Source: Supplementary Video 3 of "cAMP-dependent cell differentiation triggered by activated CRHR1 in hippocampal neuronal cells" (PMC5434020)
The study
The authors use HT22 cells, a mouse hippocampal neuronal line, stably expressing the corticotropin-releasing hormone receptor 1 (CRHR1; the clones carry a cMyc-tagged receptor). They study what activating this G protein-coupled receptor does to the cells and which signalling pathways, including cAMP sources, are involved.

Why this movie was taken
CRHR1 has more than one natural ligand. Here HT22-CRHR1 cells are stimulated with 100 nM urocortin 1 (UCN1), a peptide related to CRH, at time 0. Companion movies show the same cells under basal conditions (Video 1) and with 100 nM CRH (Video 2). This is a single-panel, greyscale, transmitted-light time-lapse with a relief-like look; no fluorescent marker is mentioned for it. There are 61 frames. The frame interval, total duration and scale are not given for this movie, and no clock or scale bar is visible in the frames supplied.

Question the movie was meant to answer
What, if anything, happens to the shape and behaviour of the cells over time after UCN1 is added?

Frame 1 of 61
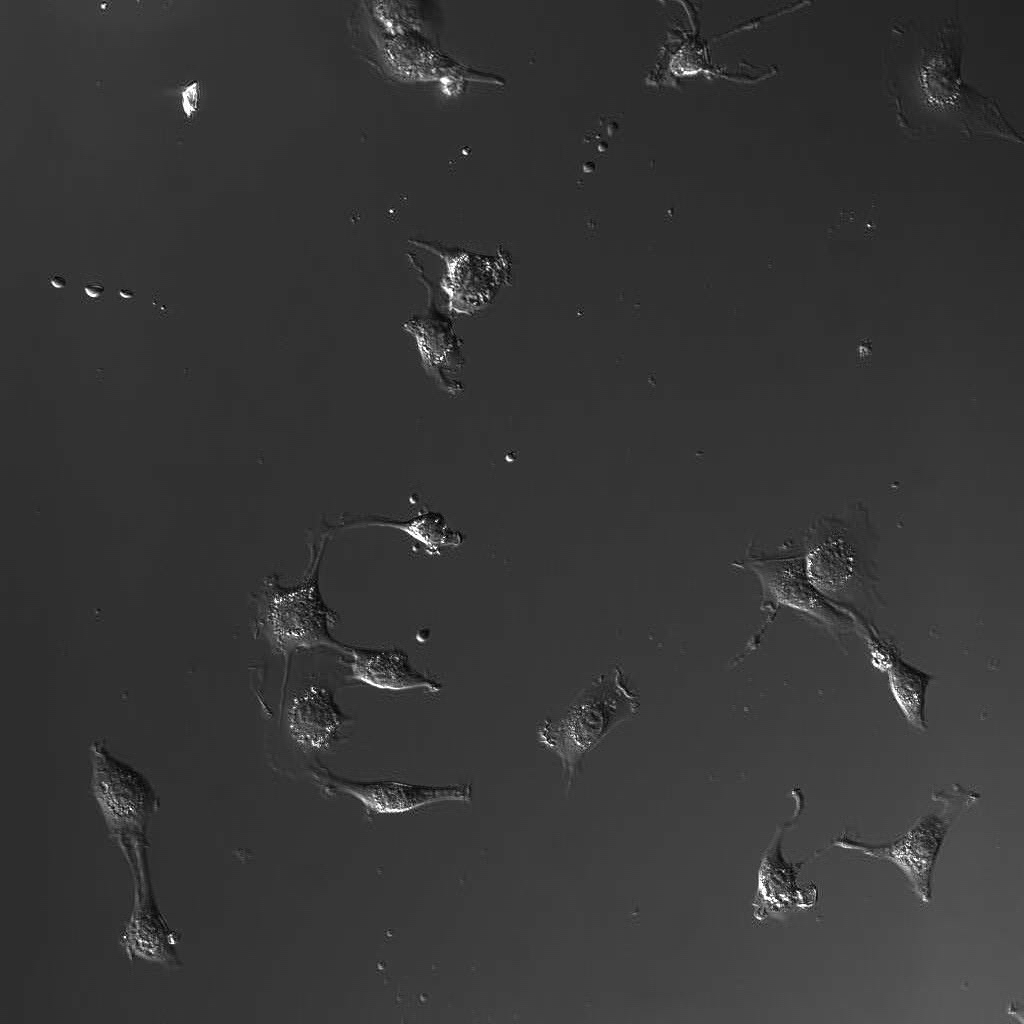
HT22 cells are an immortalised mouse hippocampal line that still divides and crawls, and here they stably carry CRHR1. Their outline reflects a balance between actin pushing out the edge, actomyosin pulling inward, adhesions gripping the dish and microtubules supporting longer processes. When UCN1 binds CRHR1, the receptor is known to couple mainly to Gs, raising cAMP through membrane adenylyl cyclases. In some neuronal cells, including this line, soluble adenylyl cyclase also contributes. cAMP acts through PKA and EPAC, which can restrain RhoA-driven contraction and alter Rac and Rap activity, so receptor activation could plausibly reshape the cells. The movie tests whether UCN1 does this; only the companion basal movie can separate it from spontaneous motility.

At the start, the cells are sparse, attached and already varied. Several are polygonal or spindle-shaped, with granular, organelle-rich bodies, ruffled or thin spread margins and short, blunt protrusions. Others already have long processes, some reaching neighbours, and one pair is joined by a thick bridge, perhaps a trailing tail or sister cells separating. Long extensions therefore cannot by themselves be credited to UCN1; the evidence must be change within individual cells. Relief contrast shows optical-path gradients, not cAMP or receptor activity.

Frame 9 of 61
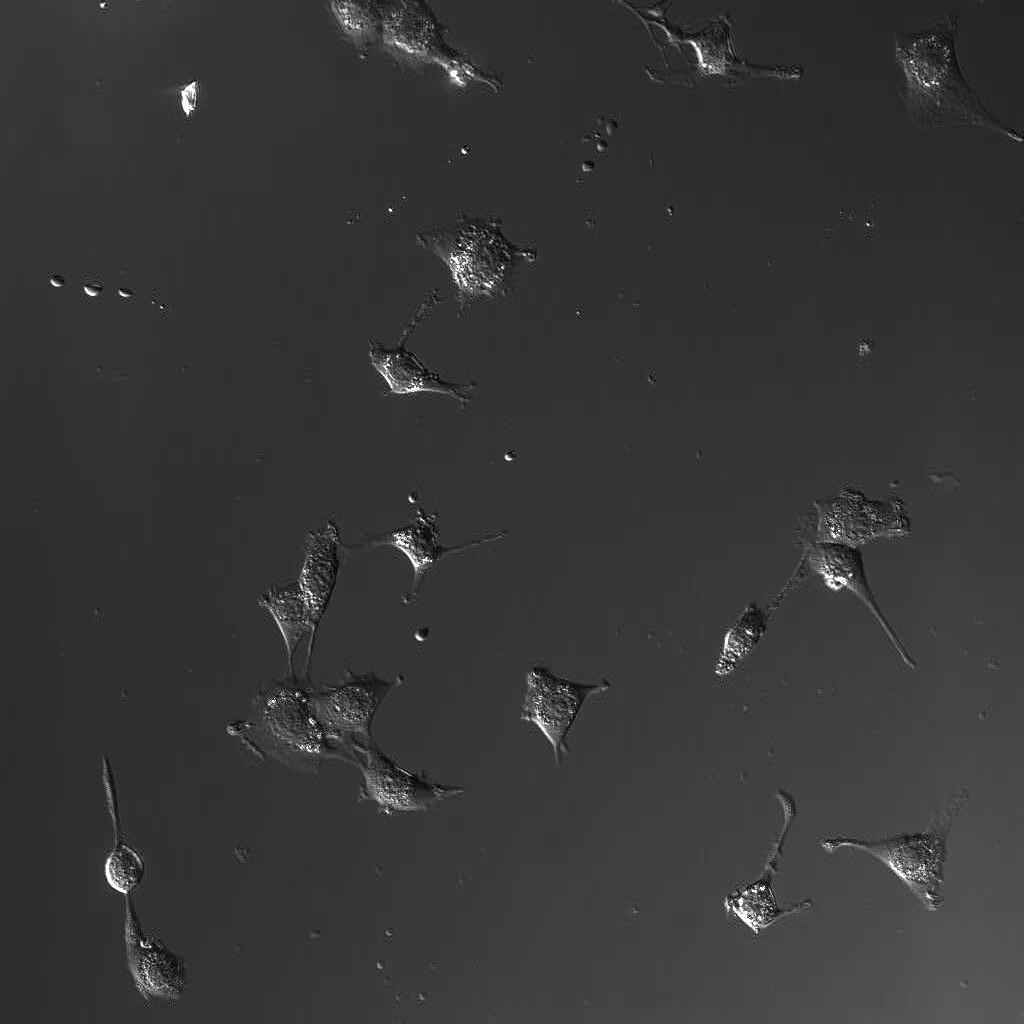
The cells are remodelling vigorously, but without one shared shape change. The clearest early event is probably a division. In the left-hand cluster, a spread polygonal cell rounds up almost at once, stays round for a few frames, then re-spreads, and two cells now lie where it had been. Cytokinesis itself is not resolved. In the pair joined by a bridge, the upper cell has now rounded into a smooth ball, its thin processes still attached. That suggests mitotic entry, though strong contraction could look similar.

Other cells hint at a more neurite-like shape. The uppermost cell of the left cluster sends out slender new processes. The isolated elongated cell pulls its broad margins into tapered corners, as expected if adhesions hold while actomyosin retracts the edge between them. In the right-hand group, one body moves back toward its neighbour, leaving a long, straight trailing process, so length here partly reflects migration. cAMP-dependent relaxation of RhoA could contribute, but ordinary motility remains sufficient.

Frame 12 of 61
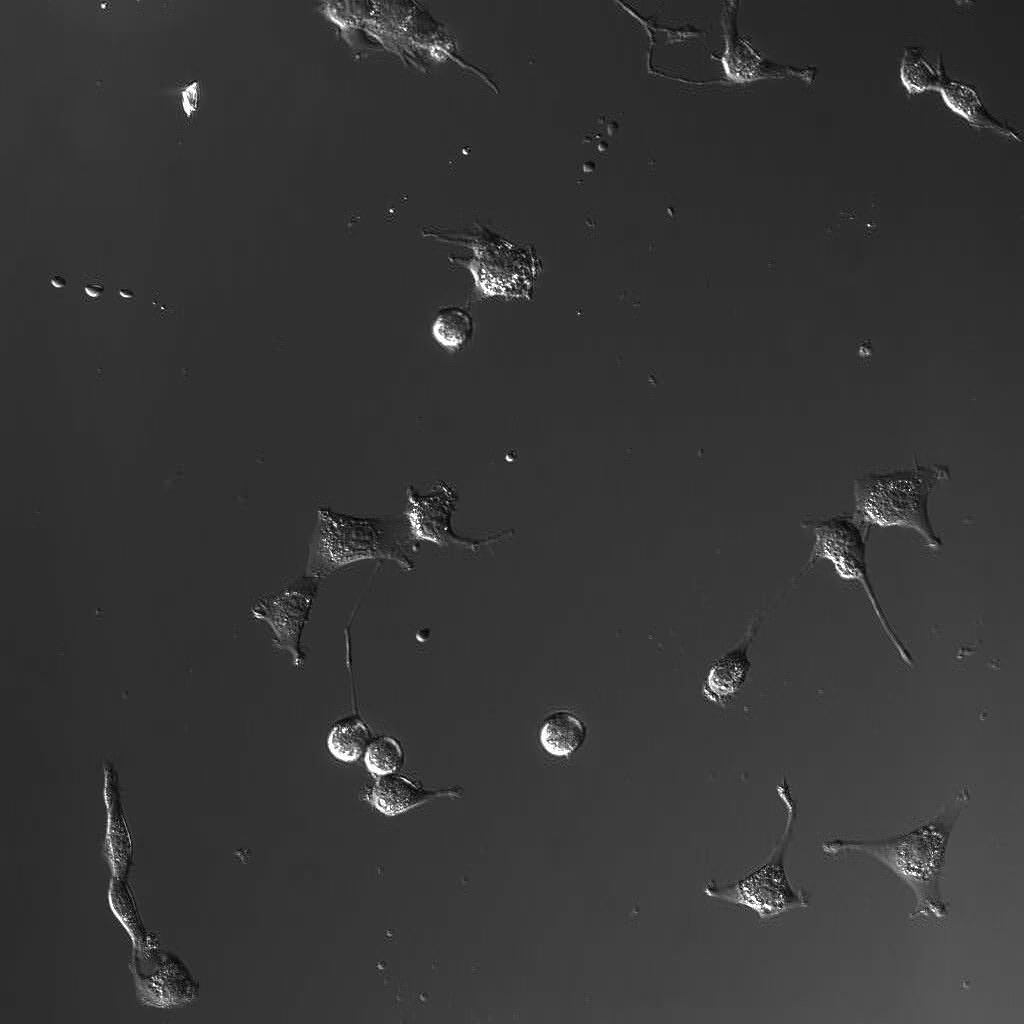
The dominant activity is now cell division. The rounded upper cell of the bridged pair was indeed mitotic: it splits in two, and the daughters re-spread in line along the old process, probably guided by adhesive remnants it left. At the top right edge, a spread cell goes through the whole sequence in three frames: it rounds, becomes two-lobed, then re-spreads as two elongated daughters.

Four more cells have rounded: the partner below the upper-middle cell, the isolated cell between the two main groups, and two neighbours in the left cluster, one after the other. Smooth outlines without blebbing favour mitotic entry over apoptosis, though none has yet divided. Mitotic cells are known to loosen adhesions and stiffen the actomyosin cortex, which would explain how quickly tapered corners disappear.

Non-dividing cells keep their processes, and the lower-right long-process cell broadens into a triangle. The clustered divisions may reflect shared cell-cycle timing; nothing here ties them to UCN1.

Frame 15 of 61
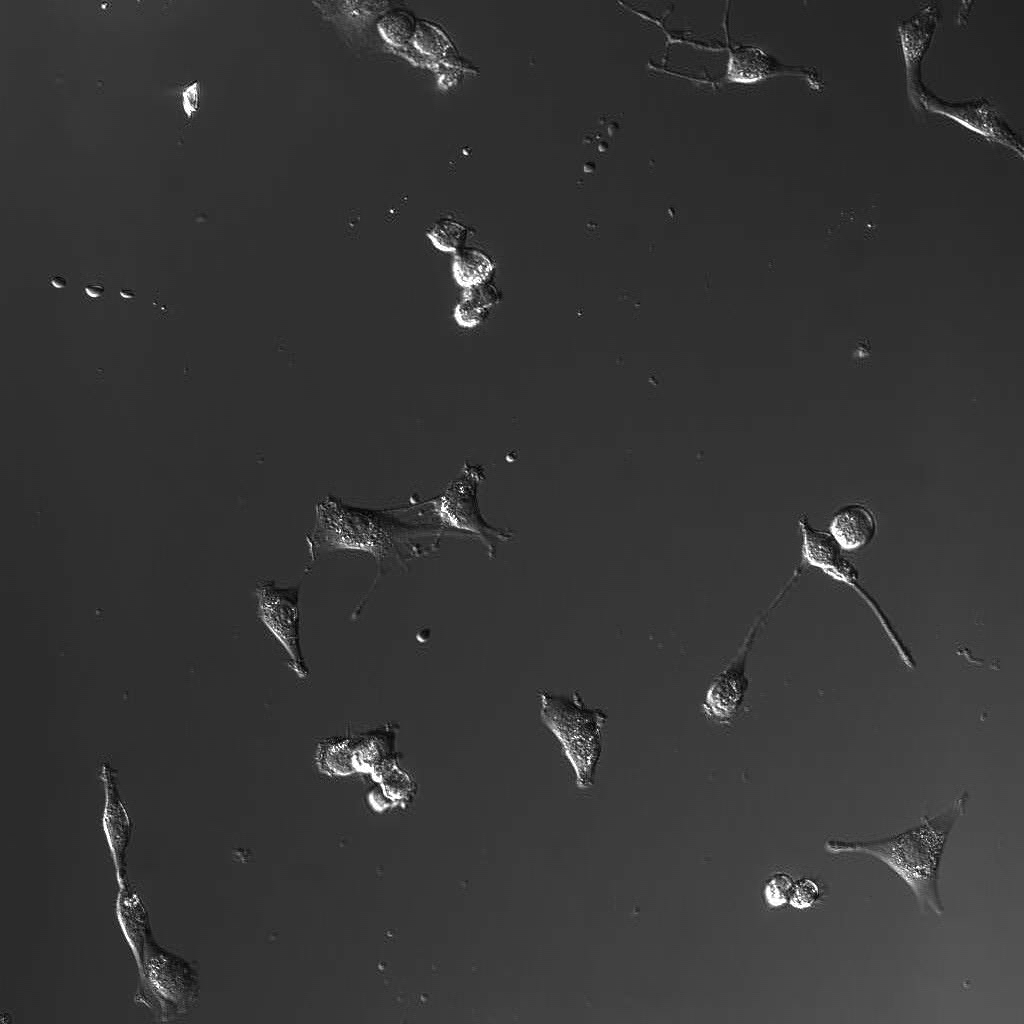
The wave of mitosis continues, and several rounded cells now prove to have been dividing rather than dying. The isolated cell becomes two-lobed and then re-spreads, though its daughters overlap too closely to separate. The upper-middle pair is round together, then forms a chain of four bodies, most simply explained by both cells dividing. The lower-right three-armed cell loses its long process within one frame, rounds and cleaves into two equal lobes. One top-edge cell follows the same course, while a right-hand cell has rounded but not yet divided.

Long processes are therefore no sign of cell-cycle exit here: mitotic cells probably release adhesions and reorganise the cytoskeleton that supported them. Since mammalian mitosis commonly takes about an hour, frames are probably tens of minutes apart, too sparse to catch rapid cAMP-driven shape changes.

Among interphase cells, the top branched cell elaborates its thin arbor, and the top-right daughters lengthen while still connected. These could suit a UCN1 effect, but remain isolated examples.

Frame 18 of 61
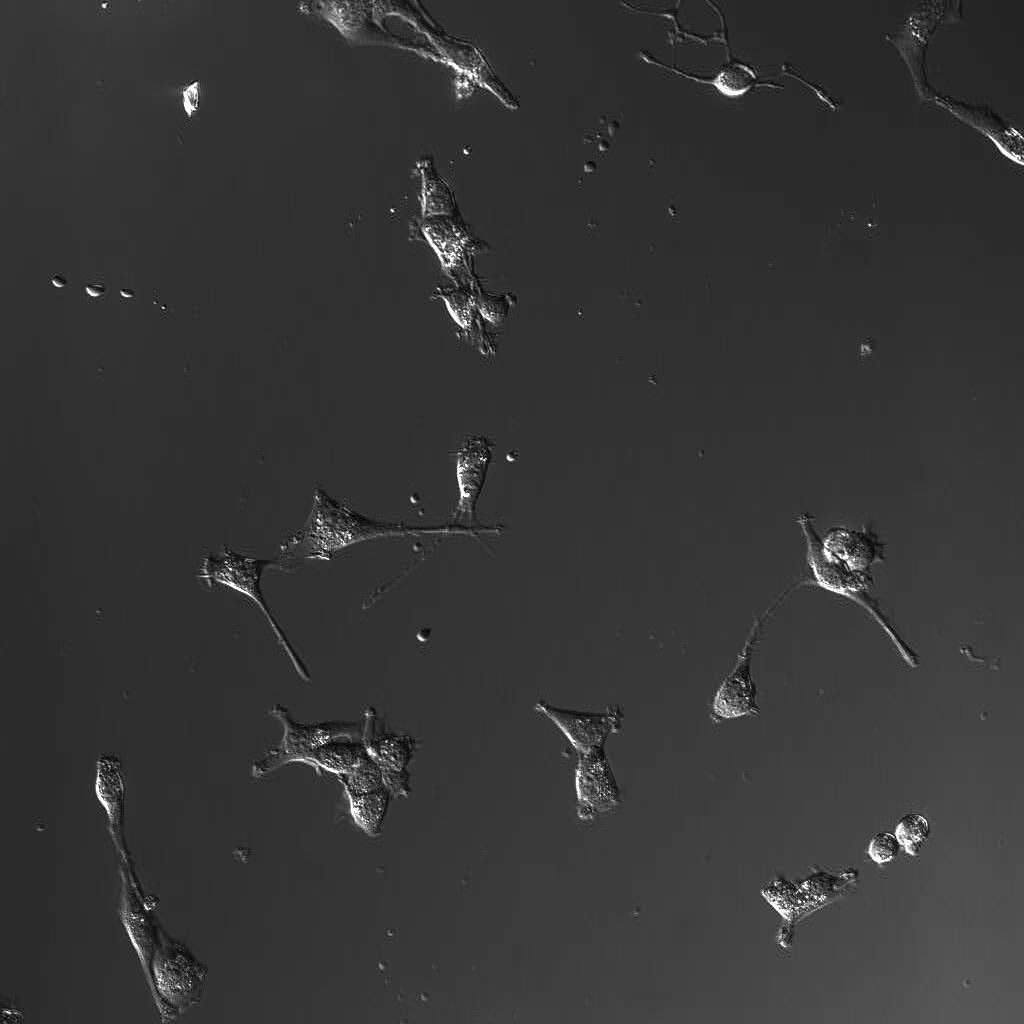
The cells are leaving the mitotic wave and re-spreading, and some processes now form by cell-body movement. In the left cluster, the lower-left cell crawls away while its rear tip stays almost fixed, drawing the tail into a long, straight process. That is towing from a persistent adhesion rather than growth-cone advance. Its neighbour's broad margin narrows to a thin process, probably as actomyosin retracts the edge around anchored points.

The isolated cell's daughters are now distinct, joined at a narrow waist, confirming its division. The upper-middle chain and the clump below the left cluster flatten and extend margins again. At lower right, the earlier daughters spread while their triangular neighbour rounds within a frame, then cleaves.

The top branched cell rounds but keeps its arbor, so rounding need not erase processes; mitosis is likely but unproven. The right-hand round cell roughens and begins spreading against its neighbour, with division unresolved. UCN1-driven cAMP could favour thinning, but post-mitotic spreading and migration also explain these shapes.

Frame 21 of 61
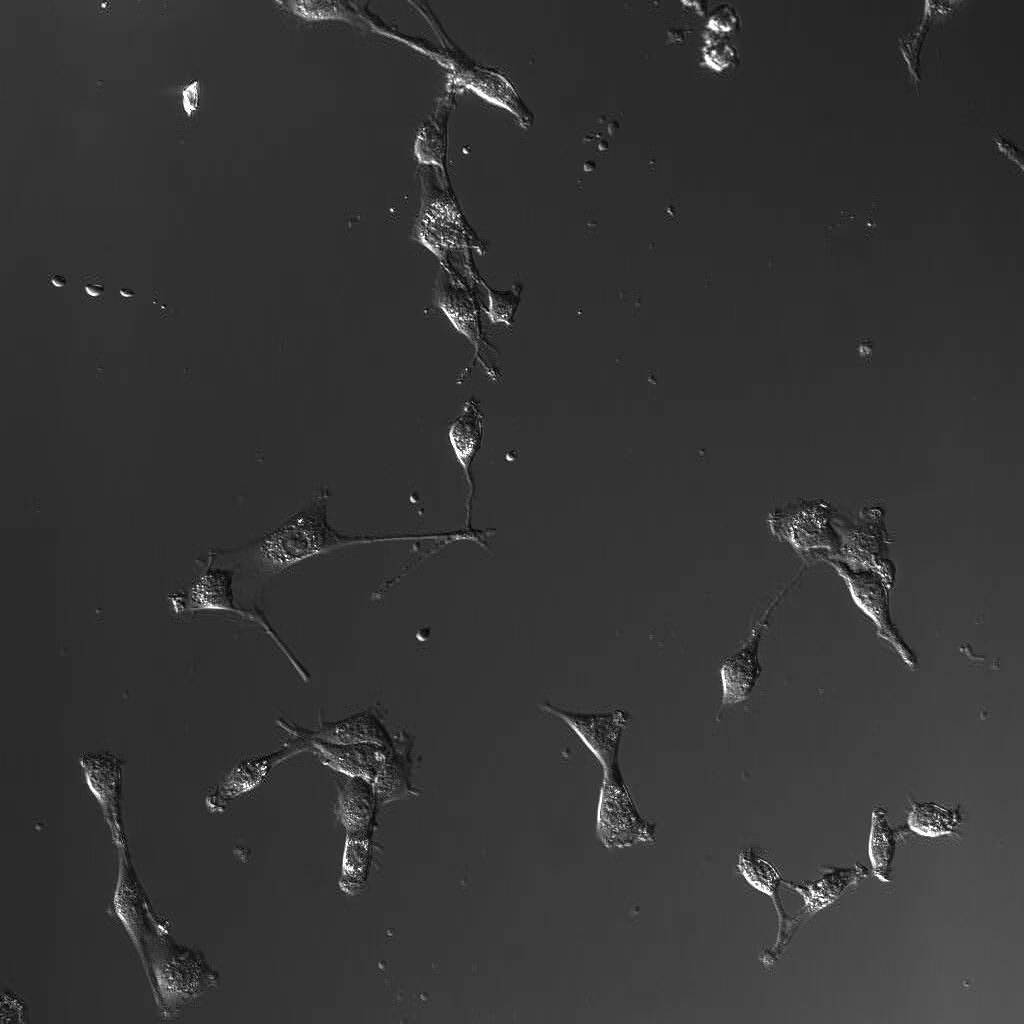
The daughters are now leaving their birthplaces, and crawling makes most of the new thin processes. In the left cluster, the upper cell moves off while its rear stays stuck to its neighbour's process, so a broad base thins to a thread. The triangular cell shifts the other way and flattens until its nucleus shows, and its anchored process stretches. The cell leaving the clump below and one of the lower-right pair draw out tails likewise, probably by rear contraction against persistent adhesions.

The top branched cell withdraws most of its arbor, then becomes two-lobed. It was mitotic, and it kept its processes only briefly. The right-hand round cell re-spreads into a three-bodied group, supporting division. The newest lower-right daughters re-spread within a frame, then taper, still linked; the top-right pair loses its connecting process.

Elongation is therefore becoming common, but it follows division and dispersal. UCN1 could favour it through cAMP; this movie alone cannot show that.

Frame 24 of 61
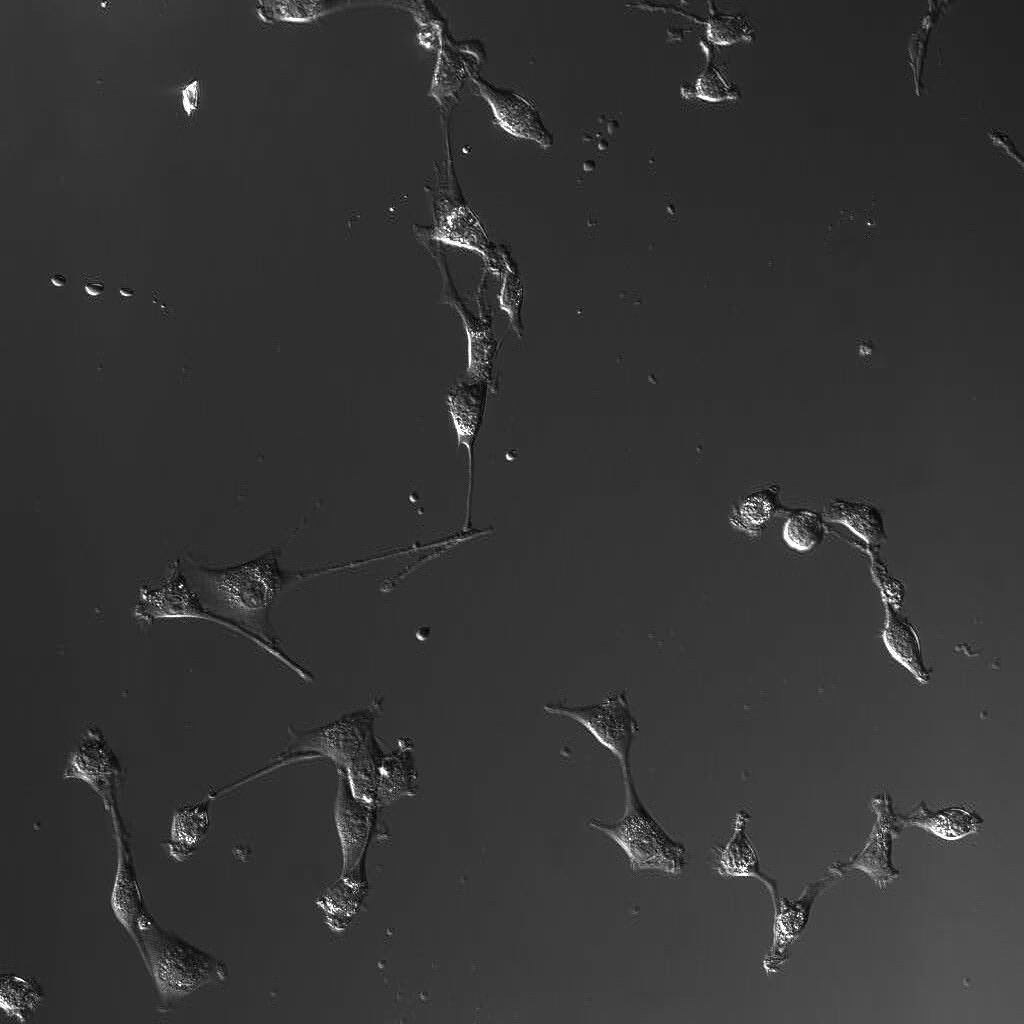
The cells continue to disperse, but one shows how reversible a long process can be. In the right-hand group, the outlying cell stays stretched on its tail for two frames, then vanishes from its position within one frame, and a smooth round cell appears where the tail was anchored. It most likely lost its leading adhesions and was pulled back by the tension in its tail. Mitotic entry could explain both release and rounding, but no division is visible yet.

Elsewhere, sister cells convert their contacts into thin bridges as they separate: the isolated pair's waist narrows, and its lower daughter adds a side process. The top branched cell's daughters have re-spread with new slender processes, confirming its division. In the lower-right chain, one body slides into its forked process toward the anchored tip, so bodies can also follow processes already laid down. UCN1-driven cAMP might favour this thinning, but traction and adhesion suffice.

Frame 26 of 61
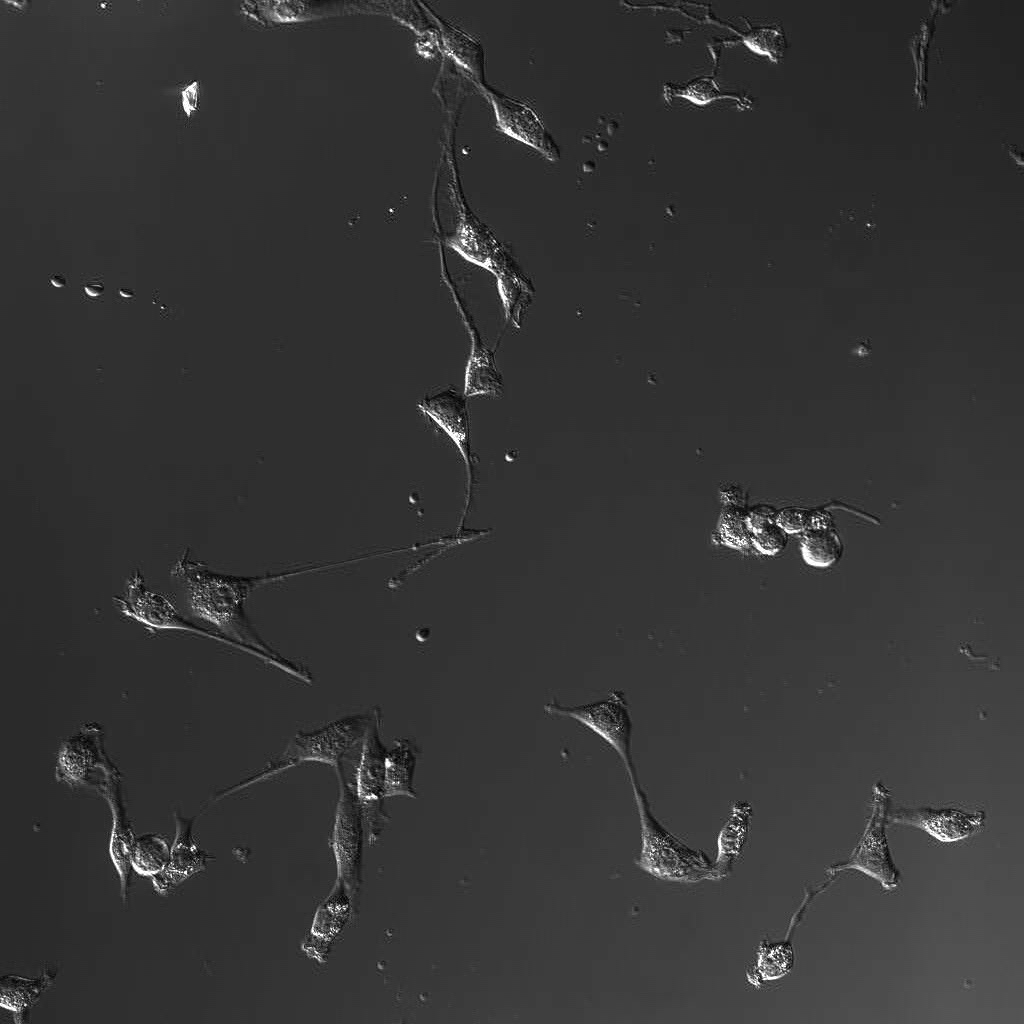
Mitosis resumes and again makes long shapes collapse. In the right-hand group, the cell that snapped back to its tail's anchor has now become two-lobed, so mitotic entry explains its sudden rounding better than a simple loss of leading adhesions, though recoil probably helped move it. The spindle cell at the far end of the same chain then repeats this: within one frame it leaves its outpost and becomes a smooth ball against the group, still undivided. The lower spread cell of the left-hand chain rounds just as fast, probably also mitotic.

Among interphase cells, contacts change hands. One lower-right cell drops its link to its neighbour and joins the isolated pair's lower daughter, while that neighbour slides to its process tip and leaves a longer tail. In the upper-middle chain and left cluster, processes thin and lengthen as bodies shift away. UCN1 is evidently not stopping proliferation at this point; whether it promotes the thinning remains open.

